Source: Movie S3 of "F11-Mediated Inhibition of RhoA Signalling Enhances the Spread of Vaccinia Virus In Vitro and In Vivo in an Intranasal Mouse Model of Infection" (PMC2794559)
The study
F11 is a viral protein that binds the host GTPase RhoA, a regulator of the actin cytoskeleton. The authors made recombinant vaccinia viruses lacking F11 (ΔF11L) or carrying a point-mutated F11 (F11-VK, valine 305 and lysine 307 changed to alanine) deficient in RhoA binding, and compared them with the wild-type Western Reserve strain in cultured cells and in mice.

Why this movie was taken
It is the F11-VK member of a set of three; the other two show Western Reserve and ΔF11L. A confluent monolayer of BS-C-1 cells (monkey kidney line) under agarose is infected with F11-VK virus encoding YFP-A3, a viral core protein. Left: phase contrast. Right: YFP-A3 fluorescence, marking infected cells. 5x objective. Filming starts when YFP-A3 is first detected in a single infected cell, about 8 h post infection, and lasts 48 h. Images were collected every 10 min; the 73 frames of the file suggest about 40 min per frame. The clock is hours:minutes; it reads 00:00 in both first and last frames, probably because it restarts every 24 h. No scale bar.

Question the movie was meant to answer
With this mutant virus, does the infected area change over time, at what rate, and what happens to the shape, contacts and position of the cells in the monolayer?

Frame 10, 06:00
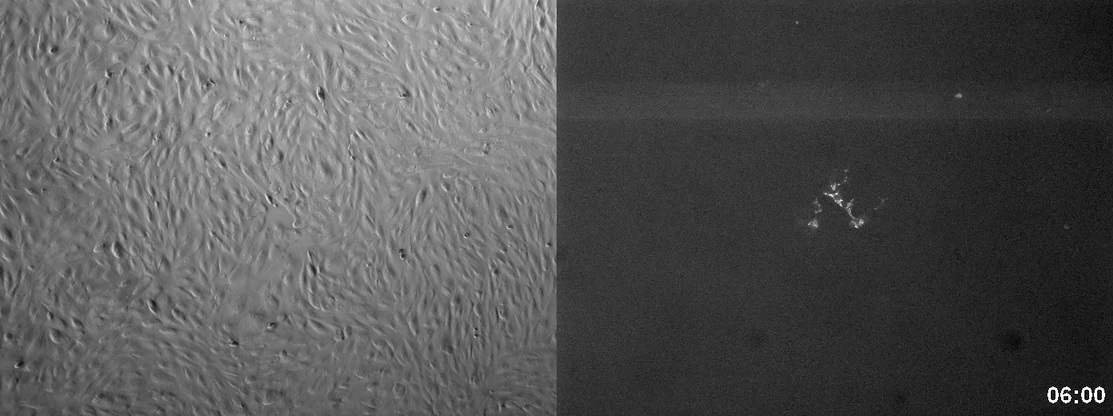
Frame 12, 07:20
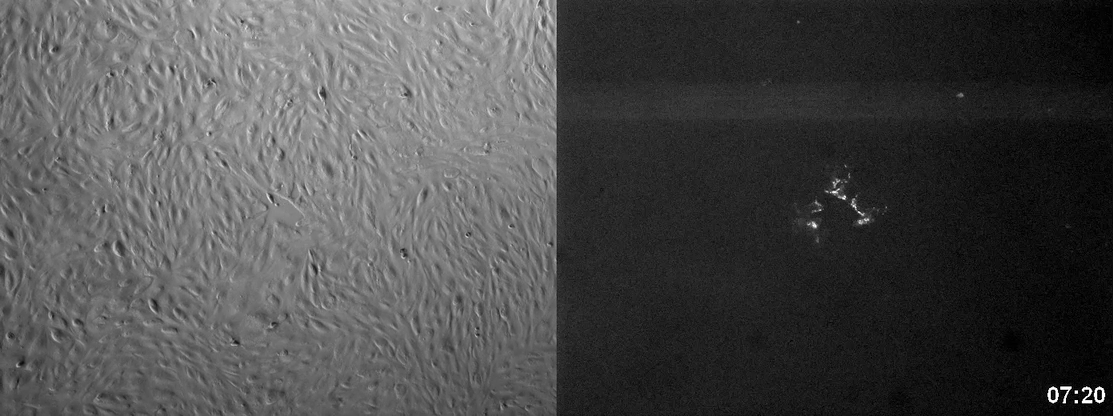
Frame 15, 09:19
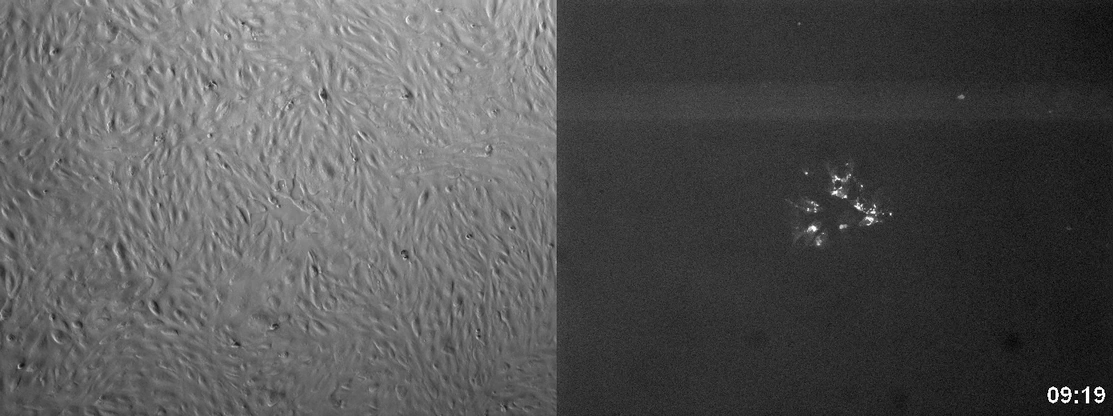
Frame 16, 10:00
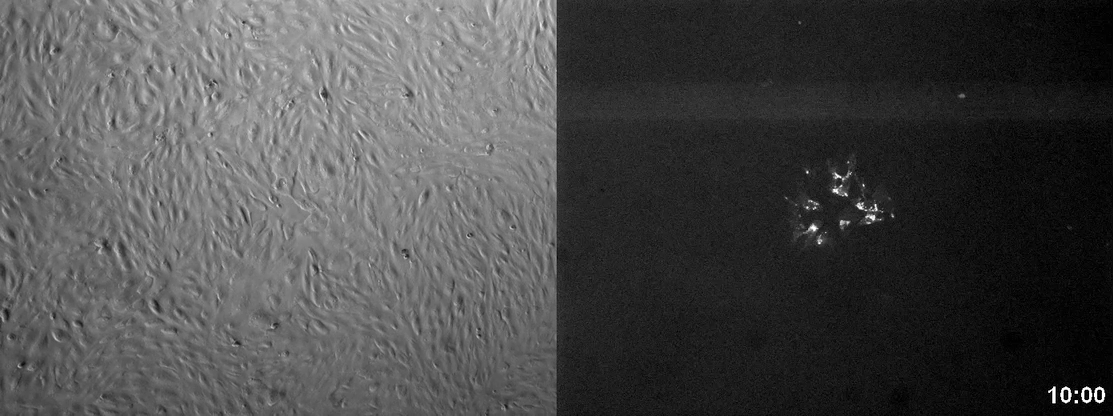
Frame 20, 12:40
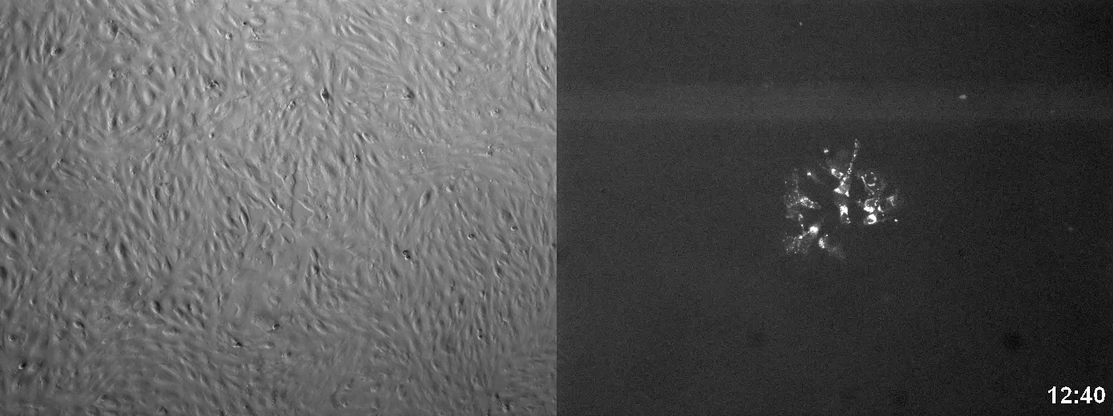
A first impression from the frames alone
Cells labelled late keep their contacts far longer than the founding cells did at the same infection age. Seen: a gap opens beside the first cell about 3-4 h after YFP-A3 appears. More gaps follow in the centre over the next 20 h or so. Cells that joined the edge at about 23-28 h have carried label for roughly 20 h by the end, yet much of that zone has no comparable large gaps. Infection age alone therefore does not predict contact failure. Inference: the early gaps may relax local tension, the founder may sit at a weak place in the sheet, repeated infection may add to damage in the centre, or later-infected cells may be braced by neighbours on both sides. Notes 9 and 12 linked gaps to local infection age; this pattern weakens that reading.

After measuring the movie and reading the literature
Gaps cluster around the first infected cells
In three spreading vaccinia infections filmed once each, bare gaps between cells lay mostly near the first infected cells and were scarce where the advancing edge arrived later, but this depends partly on how infection age is timed, and the cause was not tested.

A focus of F11-VK vaccinia spreads through a monkey-kidney sheet and bare patches open inside it. The first reader noted that these lie in the old centre, while cells that joined the edge about 20 h before the end stay joined, and concluded that infection age alone does not predict loss of contact. The layout is right; the timing claim is only partly so.

After correcting drift and mapping when the fluorescent front passed each point, I counted as gap only areas smooth in phase and dark in fluorescence. None of 10 persistent gaps lies in tissue labelled after frame 33. At 20 h after the front passed, gaps covered 17.5% of tissue labelled at frames 9-16, about 6% at frames 17-32 and 2.0% at frames 33-40. Phase alone and a smaller size limit keep that order. It repeats in wild-type, and in ΔF11L as a single hole at the founder: three foci, one per virus.

Several results speak against a strong reading. The F11-VK gaps that did open at later-labelled sites opened sooner after label (median 2.7 h, n=5) than earlier-labelled ones (10.7 h, n=5), so the outer difference is fewer gaps, not a uniform delay. The first gap fills as cells spread into it by frames 19-22 while others open beside it, leaving the founder zone at 12-20 h with as little gap as the outer zone. Above all, the result depends on the clock. Front label at the edge may come from virions that have just arrived. Allowing outer cells 8 h leaves the difference in place, but timing from bright label weakens it in F11-VK, removes it in wild-type and, at the higher threshold, reverses it in ΔF11L. That clock is biased, since early gaps never brighten, but nothing better was available.

The cause is untested. Calendar time cannot be separated from cohort in one focus. Seven wild-type secondary foci offered a test of whether any lone infected cell opens a gap: one did so within hours, but overall the excess was not significant (p 0.22). Sheet texture before infection was smoother at some later gap sites in F11-VK and ΔF11L, not in wild-type. Outer cells are not dimmer at equal age, so weak infection is an unlikely reason.

The paper already shows central clearing and reports loss of adhesion at the initial site. What remains is the equal-age comparison, suggestive in three foci. More foci, an entry-time marker and a junction marker would be needed.

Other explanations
1. Label-age mismatch (about 0.35 as a major contributor). Founder label reports late protein about 8 h after infection; edge label may include newly arrived virions. FOR: vaccinia virions decorate early-infected edge cells; bright-label results. AGAINST: the gradient survives an 8 h handicap.
2. Calendar time (about 0.3): inseparable from cohort in one focus. FOR: uninfected texture falls 0.92 to 0.68 in F11-VK. AGAINST: smaller change in ΔF11L, 0.94 to 0.83; in WR one new gap opens at frames 46-49 at an isolated patch labelled at frame 42, though rounded debris was already there.
3. Weak places in the sheet (about 0.3 contributes). FOR: smoother before infection at later gap sites, AUC 0.66 and 0.62 (F11-VK frames 17-24, 25-40), 0.84 at the one ΔF11L hole. AGAINST: 0.45 in F11-VK frames 9-16, 0.53-0.54 in WR.
4. Any lone infected cell opens a gap (about 0.2). WR secondary foci, n=7: mean 7.2 v 5.6% in front-labelled controls of equal label frame, p 0.22 (0.26 and 0.50 with other radii; phase-only 0.36-0.60). 2 of 7 exceeded controls at p<0.05, 2 of 7 had no gap, 1 was below its controls.
5. Outward crowding by migrating cells: possible in WR and F11-VK; ΔF11L, without appreciable migration, also has a closed outer zone, but that is one focus with one hole.
6. Repeated infection or relaxed tension: not testable here.
7. Detection artefact (under 0.15): phase-only and size checks agree, but outer values are near the floor.

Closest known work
Nearest, opened: PMC2794559, the source. Same: central clearing, founder-site loss of adhesion. Left as new: gap area compared at equal front age, and the scarcity of gaps in late-joined tissue; both depend on the clock.
PMC5425256 (opened, passages): F11 drives contraction through RhoC-ROCK from 2 h; no plaque-zone comparison in those passages.
PMC3187608 (opened, passages; commentary on Doceul 2010): late factories are absent at the plaque edge although virions decorate edge cells; bears on the label clock, not on gaps.
PMC3709573 (opened, passages): repulsion of superinfecting virions; spread, not contact failure.
PMC3877188 and PMC4587671 (abstract openings only): F11L in myxoma; plaque image analysis.
Seven searches showed no age-matched gap measurement; openly licensed papers only.

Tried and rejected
A simple-threshold plaque mask failed, replaced by a sector front. The first secondary-focus search in F11-VK picked up noise (93 objects); the local-background version left none usable in F11-VK or ΔF11L. The WR secondary-focus test looked positive when matched on front arrival and failed when matched on label frame. The bright-label clock went against the reading in WR and ΔF11L and partly in F11-VK; it is biased but is reported in full. "Many small outer gaps" was tested down to 6 px: some exist, too few to remove the order; gaps smaller than that are beyond this movie. A logistic regression separating age from distance was cut off in the output, not rerun and not used.

